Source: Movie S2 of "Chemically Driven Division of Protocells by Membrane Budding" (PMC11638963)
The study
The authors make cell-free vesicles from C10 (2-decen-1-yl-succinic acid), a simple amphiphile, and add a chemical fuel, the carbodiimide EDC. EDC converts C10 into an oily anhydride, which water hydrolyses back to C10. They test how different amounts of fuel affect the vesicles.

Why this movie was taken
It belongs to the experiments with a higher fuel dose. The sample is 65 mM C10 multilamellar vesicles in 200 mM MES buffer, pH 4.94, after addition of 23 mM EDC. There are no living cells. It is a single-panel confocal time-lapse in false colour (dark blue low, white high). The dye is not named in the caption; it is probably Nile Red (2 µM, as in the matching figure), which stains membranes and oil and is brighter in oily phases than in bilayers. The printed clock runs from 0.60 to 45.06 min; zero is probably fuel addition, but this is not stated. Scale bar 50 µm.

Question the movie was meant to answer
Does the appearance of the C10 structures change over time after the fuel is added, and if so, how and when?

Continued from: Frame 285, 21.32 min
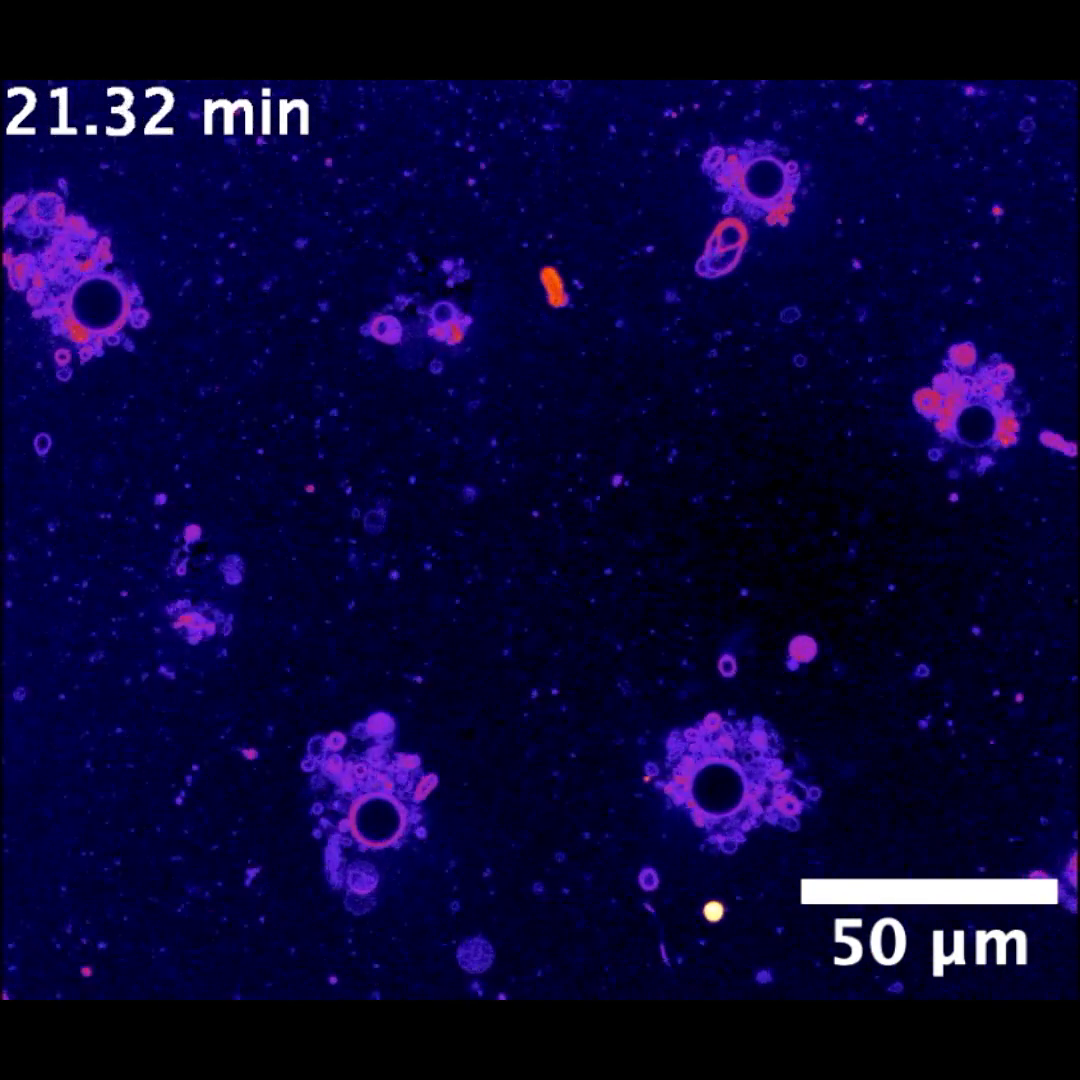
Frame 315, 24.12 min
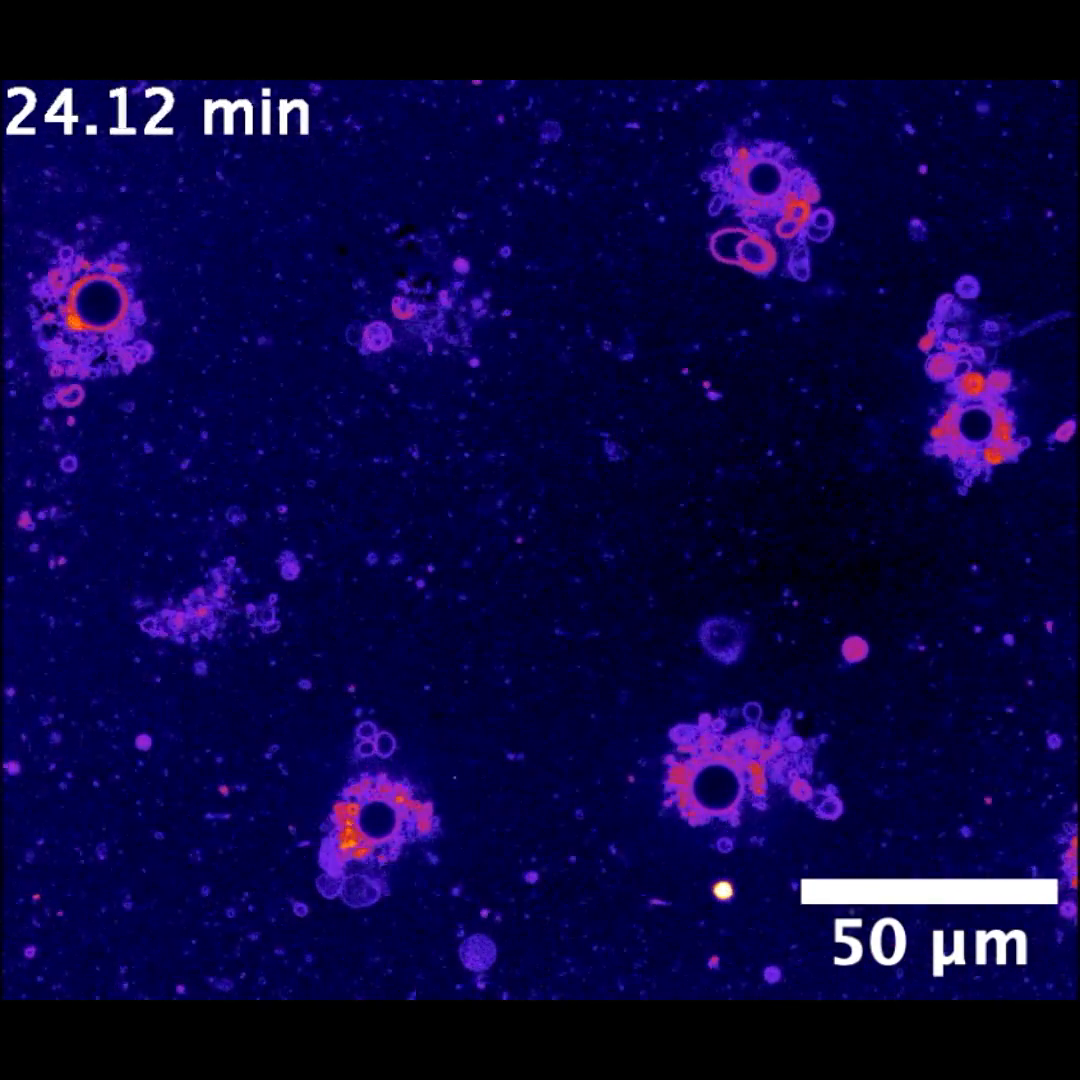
The dark cores keep shrinking while membrane keeps leaving them. The two widest narrow from about 9.8 to 8.9 µm, the lower left one from about 8.5 to 7.4 µm, and the upper and right ones from about 7.5 to 6–6.5 µm, while bright patches build up in several coats. This fits oily anhydride hydrolysing at the surface and feeding C10 into new membrane; watery lumens would instead need to lose water. A focal shift off the equator could narrow all five together, so continued shrinkage must confirm it.

Both small reservoirs are now spent: the upper one's ring closes by 21.88 min, shortly after the lower one's, and each leaves a loose cluster of vesicles. Closing in order of size is what droplets of the same oil should do, although a rising focal plane would lose the small ones first too.

Shedding can be abrupt. The upper left sphere's large vesicle plume persists to 22.78 min but is largely gone by 23.00, leaving a more even coat, probably detached by flow. Conversely, a vesicle chain appears beside the right sphere from 23.22 min, either extruded or swept into the plane.

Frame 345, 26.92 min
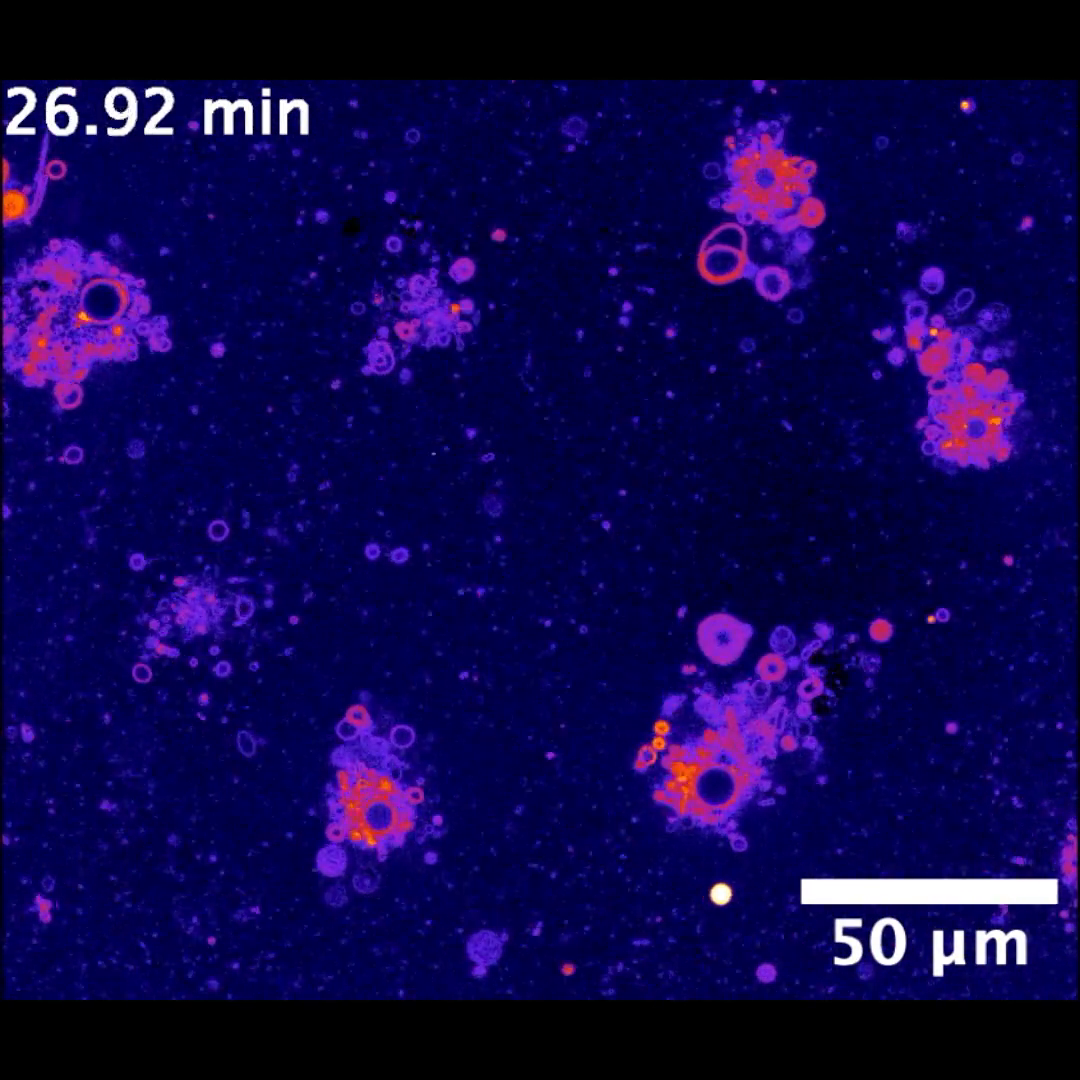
The cores keep shrinking while their coats gain membrane, as expected if anhydride hydrolyses at the surface and returns C10 to lamellae. The upper and right cores narrow from about 6 to 4 µm and the two widest by only about 1–1.5 µm from roughly 9 µm, so smaller cores lose a larger fraction. A surface-limited reaction predicts this, though a focal plane leaving the equator would mimic it. The narrowing is progressive, and vesicles crowd into the coats meanwhile. This strengthens the case for poorly stained oil over watery lumens. The haze in the smaller cores by 26.58–26.92 min is probably signal from membrane above or below.

The upper left coat becomes a broad, lopsided mass and the lower right one lengthens into a vesicle trail, suggesting continued extrusion combined with drift. A free vesicle above the latter gains a thick wall around a narrowing lumen, through added lamellae or a changing optical section. The intensely bright free sphere does not shrink, so it probably differs from the cores. The former small spheres remain loose vesicle clusters without visible cores.

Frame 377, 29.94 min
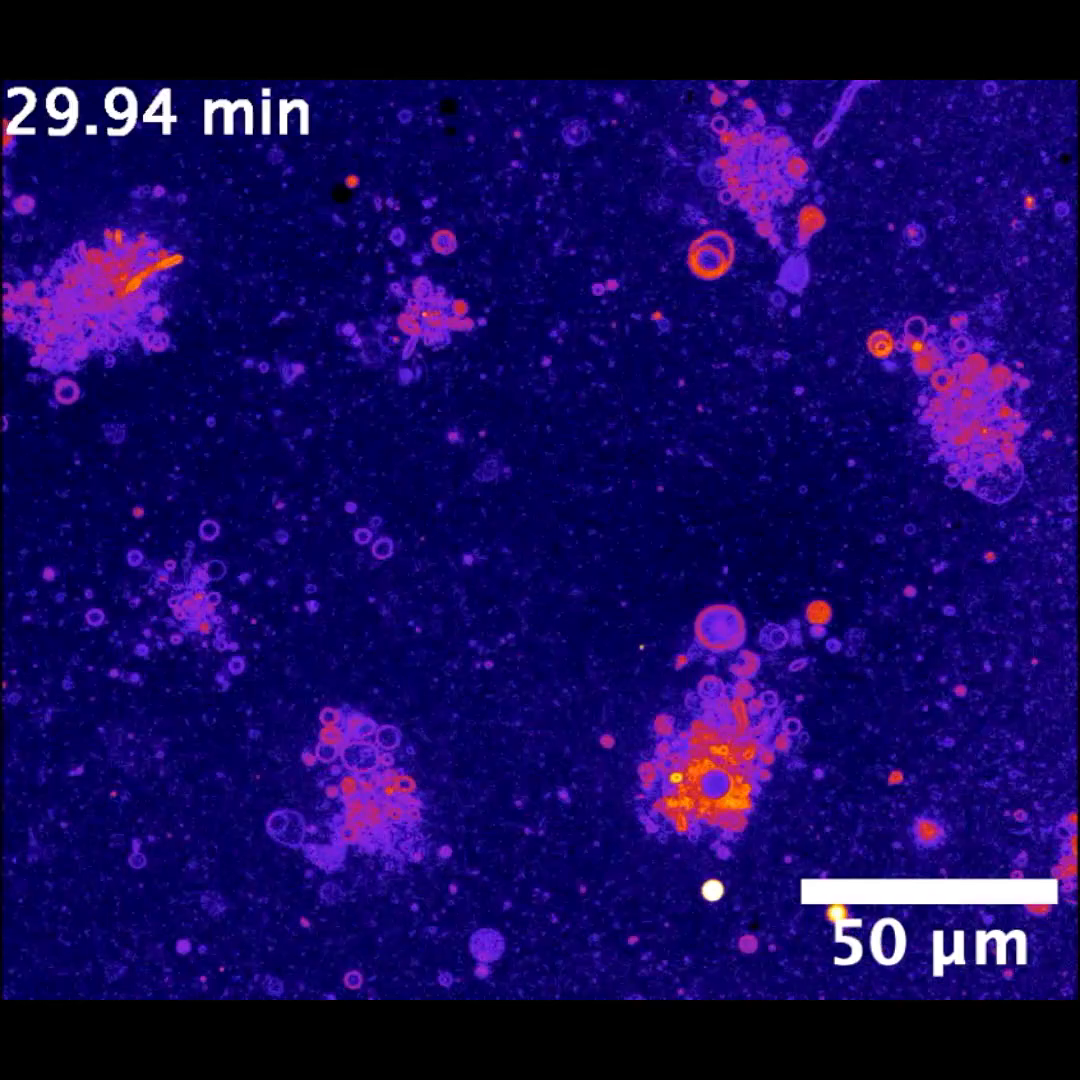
Most of the reservoirs now appear spent, leaving clusters of vesicles where four of the five large cores stood. The upper and right cores close by about 27.7 min and the wider lower left one by about 28.3, again in order of size. A bright speck then marks each of these centres: from about 27.8 min in the right one, briefly at 28.0 in the upper one, and at 28.6–29.2 in the lower left one, where it is almost 3 µm wide before fading. This is expected if the last anhydride hydrolyses and its dye and membrane condense. The lower right core narrows only from about 7.4 to 5.5 µm as bright membrane packs around it. That it stays open while smaller ones close argues against a focal shift alone.

The upper left core breaks the pattern because it leaves its coat. About 7.5 µm wide at 26.92 min, it has slid some 8 µm sideways by 27.14, with a narrower section and bright material beside it; a faint ring remains at 27.26 and nothing by 27.48. It therefore probably slipped free and moved out of the plane. The bright material left behind later sends out a thick tube about 12 µm long, so stored membrane or residual amphiphile still drives extrusion.

The free vesicle whose wall I thought might be gaining lamellae now shows a thin rim again, favouring a changing optical section.

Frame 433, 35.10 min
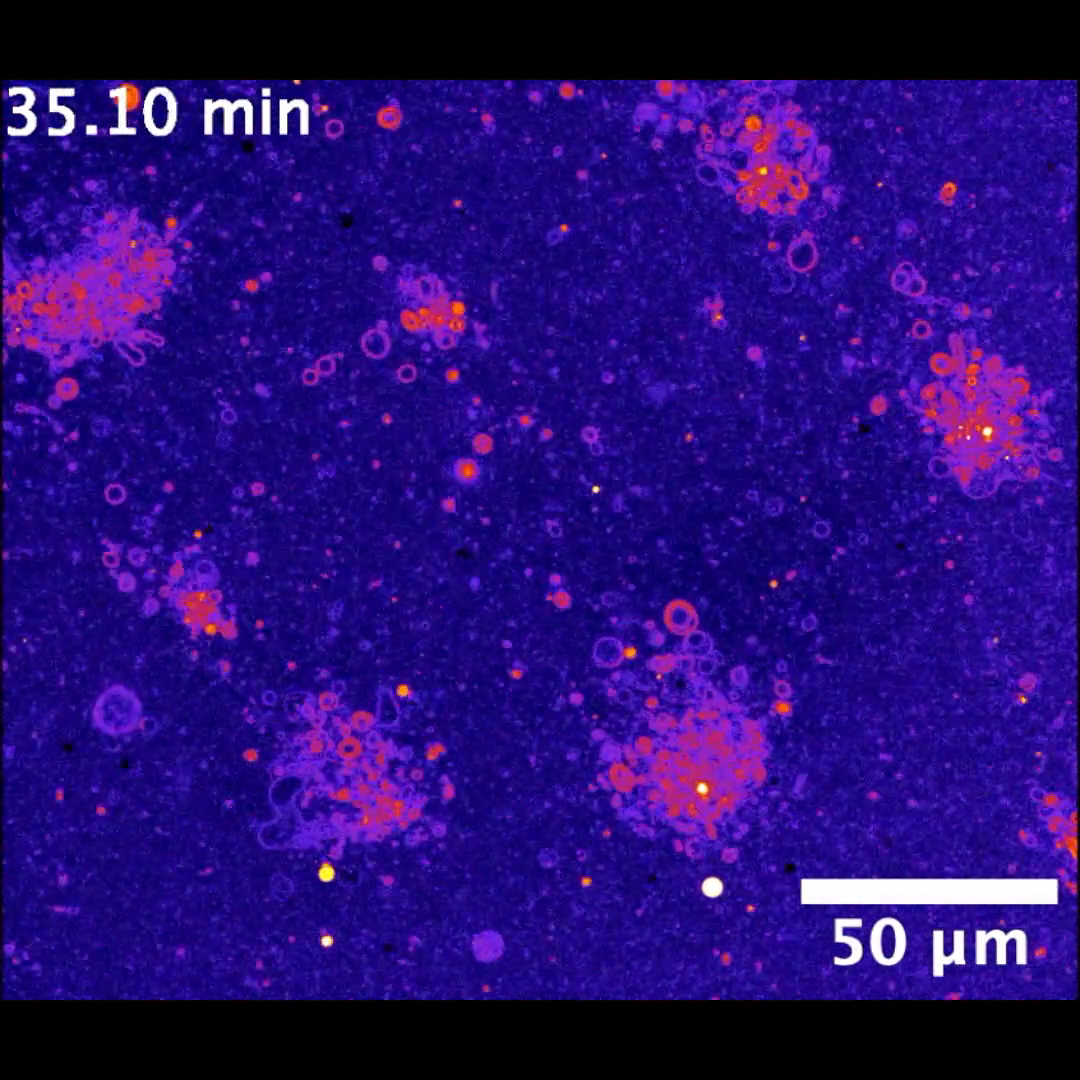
The last visible reservoir runs out, so membrane release now gives way mainly to rearrangement. The lower right core narrows to about 5 µm by 30.62 min and loses contrast with its coat by 30.84. At 31.18 a brightly stained disc about 3–4 µm wide sits in its place with short bright tubes radiating from it, and it condenses to about 2.5 µm by 31.74. The fast ending needs no special cause: this core's volume had fallen almost linearly, and steady volume loss makes the diameter collapse at the end. In related acids, droplet-forming anhydrides also decay linearly, because only the dissolved fraction hydrolyses [PMC5966463]. Dye concentrating in the last oil could explain the bright disc.

The spot persists at about 2.5 µm to 35.10 min, suggesting a stable dye-rich residue of dense membrane or oil. The surrounding coat dims by 32.52 min, probably as dye and packed membrane spread out. The clusters remain as loose vesicle assemblies: the lower left one widens and gains thin-walled, irregular vesicles, consistent with water uptake and relaxing membrane, while the upper left one's bright tube shortens and disappears, probably by recoil or loss.

Fine particles and the background brighten by 35.10 min, and specks appear in the upper and right clusters; shed vesicles could contribute, but so could a focal change. The intensely bright free sphere stays unchanged.

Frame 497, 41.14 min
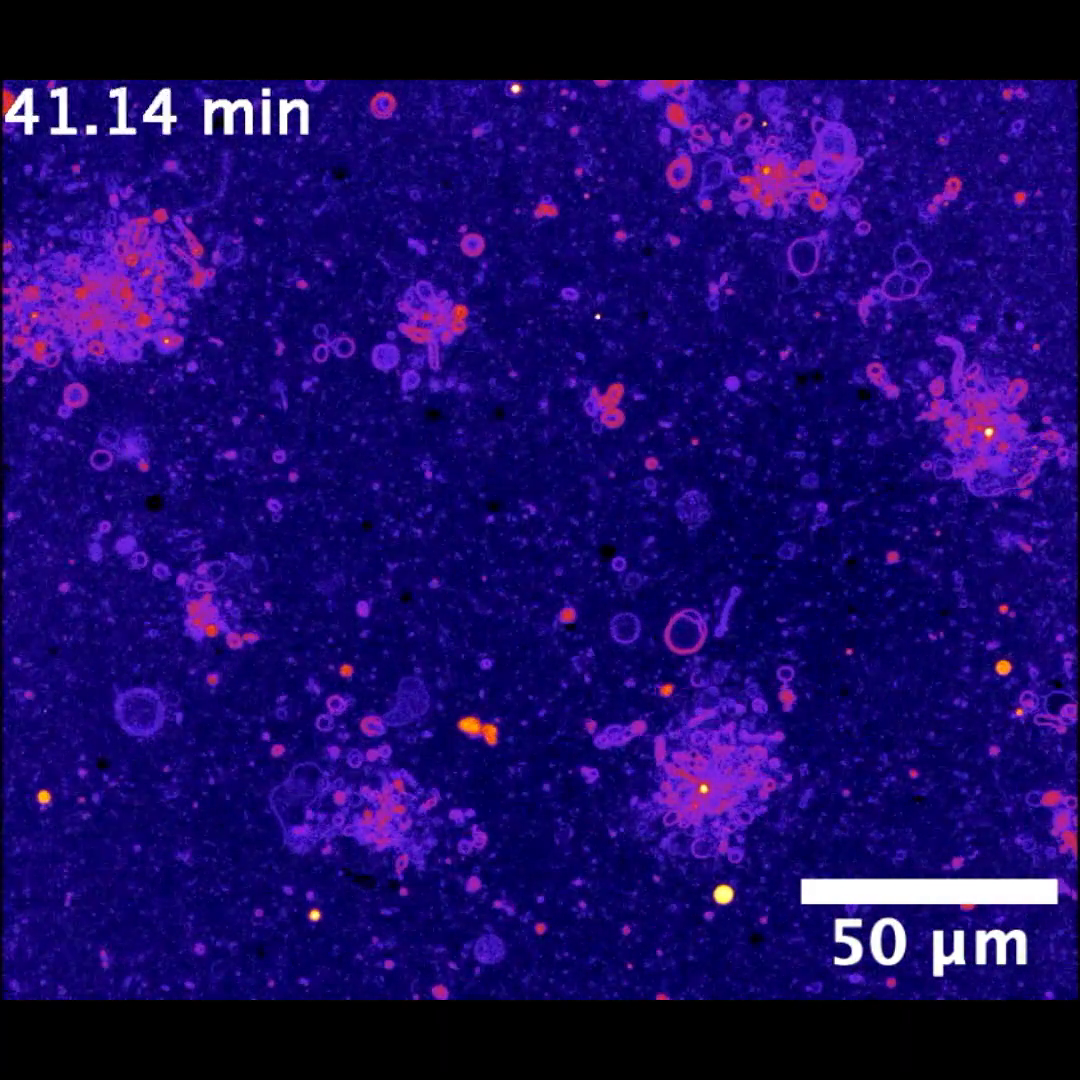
With no cores visible, the system now mainly relaxes and disperses membrane. The clusters dim and loosen, while thin-walled vesicles become prominent, as expected if packed lamellae separate and take up water. The free vesicle above the lower right cluster supports this: it widens from about 6 to 8 µm and its wall thins, though a changed section is possible.

Tubes still form or are exposed: several fringe the upper left cluster by 39.24 min, and a curved one about 10 µm long projects from the right cluster by 41.14. Stored membrane could supply them without remaining anhydride. Neighbouring vesicles near the right cluster touch without visibly fusing.

The residual spots in the right and lower right clusters persist, so this material hydrolyses or hydrates slowly, if at all. The bright free sphere finally dims without shrinking, suggesting bleaching or dye loss rather than dissolution. The background haze recedes, so its earlier brightening probably did not reflect steady vesicle accumulation.

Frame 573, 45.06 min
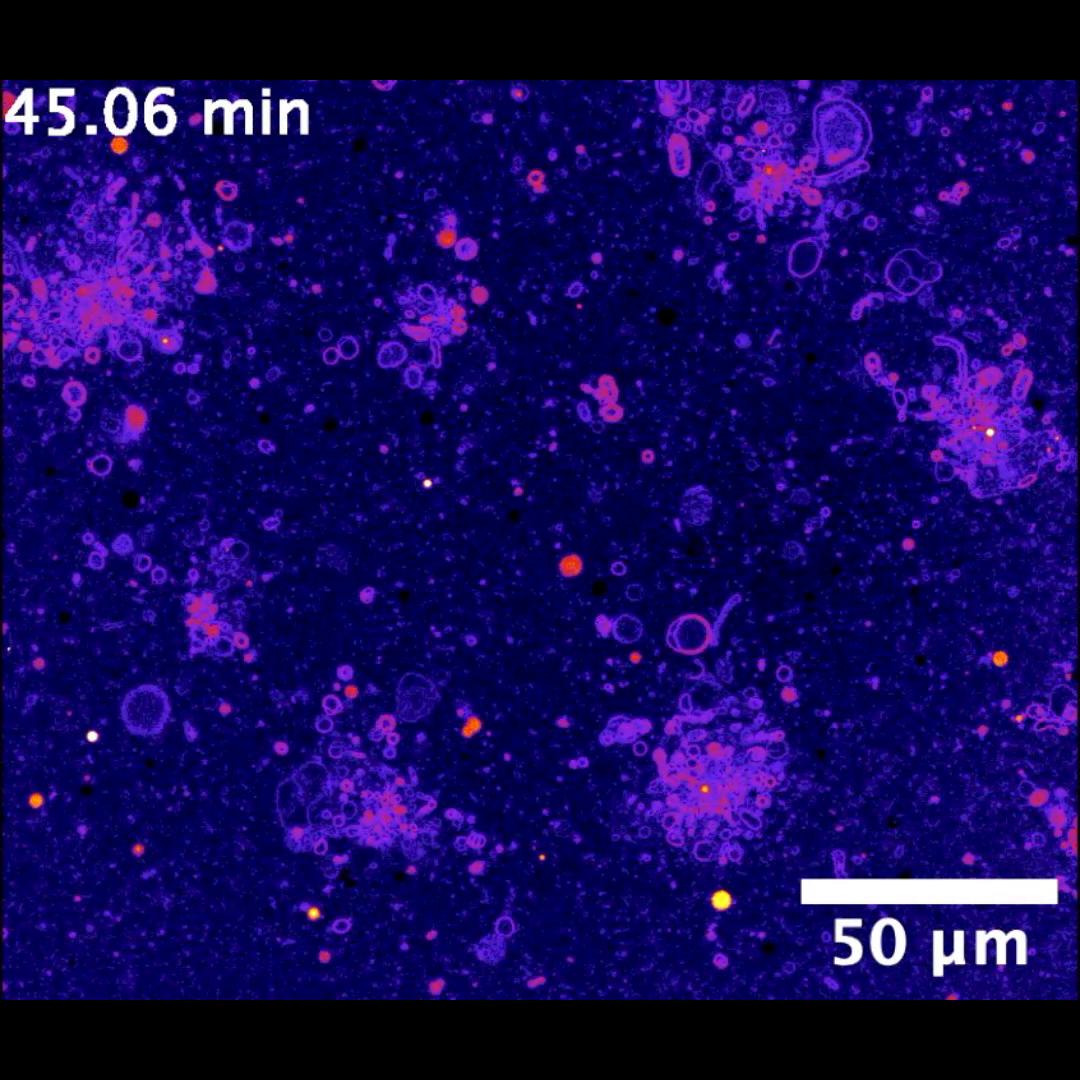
The system ends the movie as slowly loosening membrane rather than visible reservoirs, which fits spent fuel and regenerated C10 settling into hydrated vesicles. The upper left cluster loses its densely bright patches and opens into separate rings and tubes, as expected if stacked lamellae part and take up water. Sharper detail by 45.06 min also suggests a small focal shift, which may exaggerate this.

Beside the upper cluster, a folded vesicle presents a rounder outline with a speckled interior, probably through relaxation of spare membrane and enclosed vesicles. The touching vesicles near the right cluster now appear within a common oval outline; overlap or rotation could explain this without fusion.

A bright body about 5 µm wide appears below the upper left cluster by 42.26 min and later looks smaller, more likely moving through the plane than forming and hydrolysing. The residual spots in the right and lower right clusters both stay bright to the last half minute. There the right one dips for an instant and recovers, and the lower right one dims only in the closing image, so focus rather than loss of material is the likely cause and the residues still look stable. Oil remains inferred: neither dye identity nor composition was measured here.

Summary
C10 packs into bilayers. EDC should convert part of it into uncharged, oily anhydride, which water reopens to C10, so oil lasts only while fuel does. At 0.60 min, seven smooth, intensely stained spheres, probably anhydride-rich droplets, sit among fine particles. They dim by 1.38 min, and from about 2–4 min membrane tubes grow around them, as expected if regenerated C10 hydrates into lamellae at the interface. By 6.54 min weak flow has probably combed the tubes into long trails; by about 12 min coats of short lobes and vesicles replace most of them. The cores lose most of their stain between about 14.5 and 19 min without clear shrinkage, then narrow from about 19–20 min. They close in order of size: the two small ones by about 21.3 and 21.9 min, the upper and right ones by about 27.7, the lower left by about 28.3 and the lower right by about 31. The upper left core instead slips out of its coat near 27.1 min. Vesicle clusters remain and loosen until 45.06 min, probably by water uptake and relaxation of stored membrane. Flow and focal shifts contribute to some changes.

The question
Yes, appearance changes greatly, and the movie answers when and how in shape clearly. Solid spheres (0.60 min) grow tubes (6.54), become dark cores in vesicle coats (21.32), and end as core-free vesicle clusters (29.94 for most, 45.06 for all). This fits transient oil droplets hydrolysing back to membrane. Three things support oil. The cores close by size, at times a common focal shift cannot easily give. Each large core loses volume almost linearly, as droplet-forming anhydrides of related acids do because only the dissolved fraction hydrolyses [PMC5966463]. And the spheres look evenly filled once unsaturated, whereas multilamellar vesicles given 10 mM EDC in a companion recording show nested shells.

The chemical cause is answered only partly. No pre-fuel or unfuelled sample is shown, and neither anhydride nor EDC is measured. Dark cores alone could be watery; progressive, size-ordered narrowing favours poorly stained oil. The movie also does not show droplets forming: they are present in the first frame, and a closer recording of the same field that starts nearly a minute earlier already shows round, bright spheres.

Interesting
1. The large cores darken before most of their shrinkage. The fading is gradual over about 5 minutes, with a sudden step at 16.28 min that the background shares and that is therefore probably focal or instrumental. Dye may move into the coat as core composition changes, or bleach. The last remnants of four cores become brightly stained again, perhaps as dye concentrates in the final oil. Raman imaging, low-exposure controls and z-stacks would separate these.

2. One sphere is succeeded by many vesicles, some nested, after a tubular stage. Shedding, pearling or relaxation of stored membrane could produce this. I am confident of the sequence, less of the mechanism, since flow also carries vesicles in and out. Flow-free 3D imaging, with osmolarity varied and a water-soluble dye outside, would test water uptake and tube breakup.

3. Small, round, dye-excluding spots are visible in the background from about 26 min and are numerous at 45.06 min. They could be poorly stained droplets, like the cores, or bare patches in material settled on the glass. I cannot tell which. Z-stacks, reflection imaging and a second oil stain could; if they are oil, not all of it is spent.

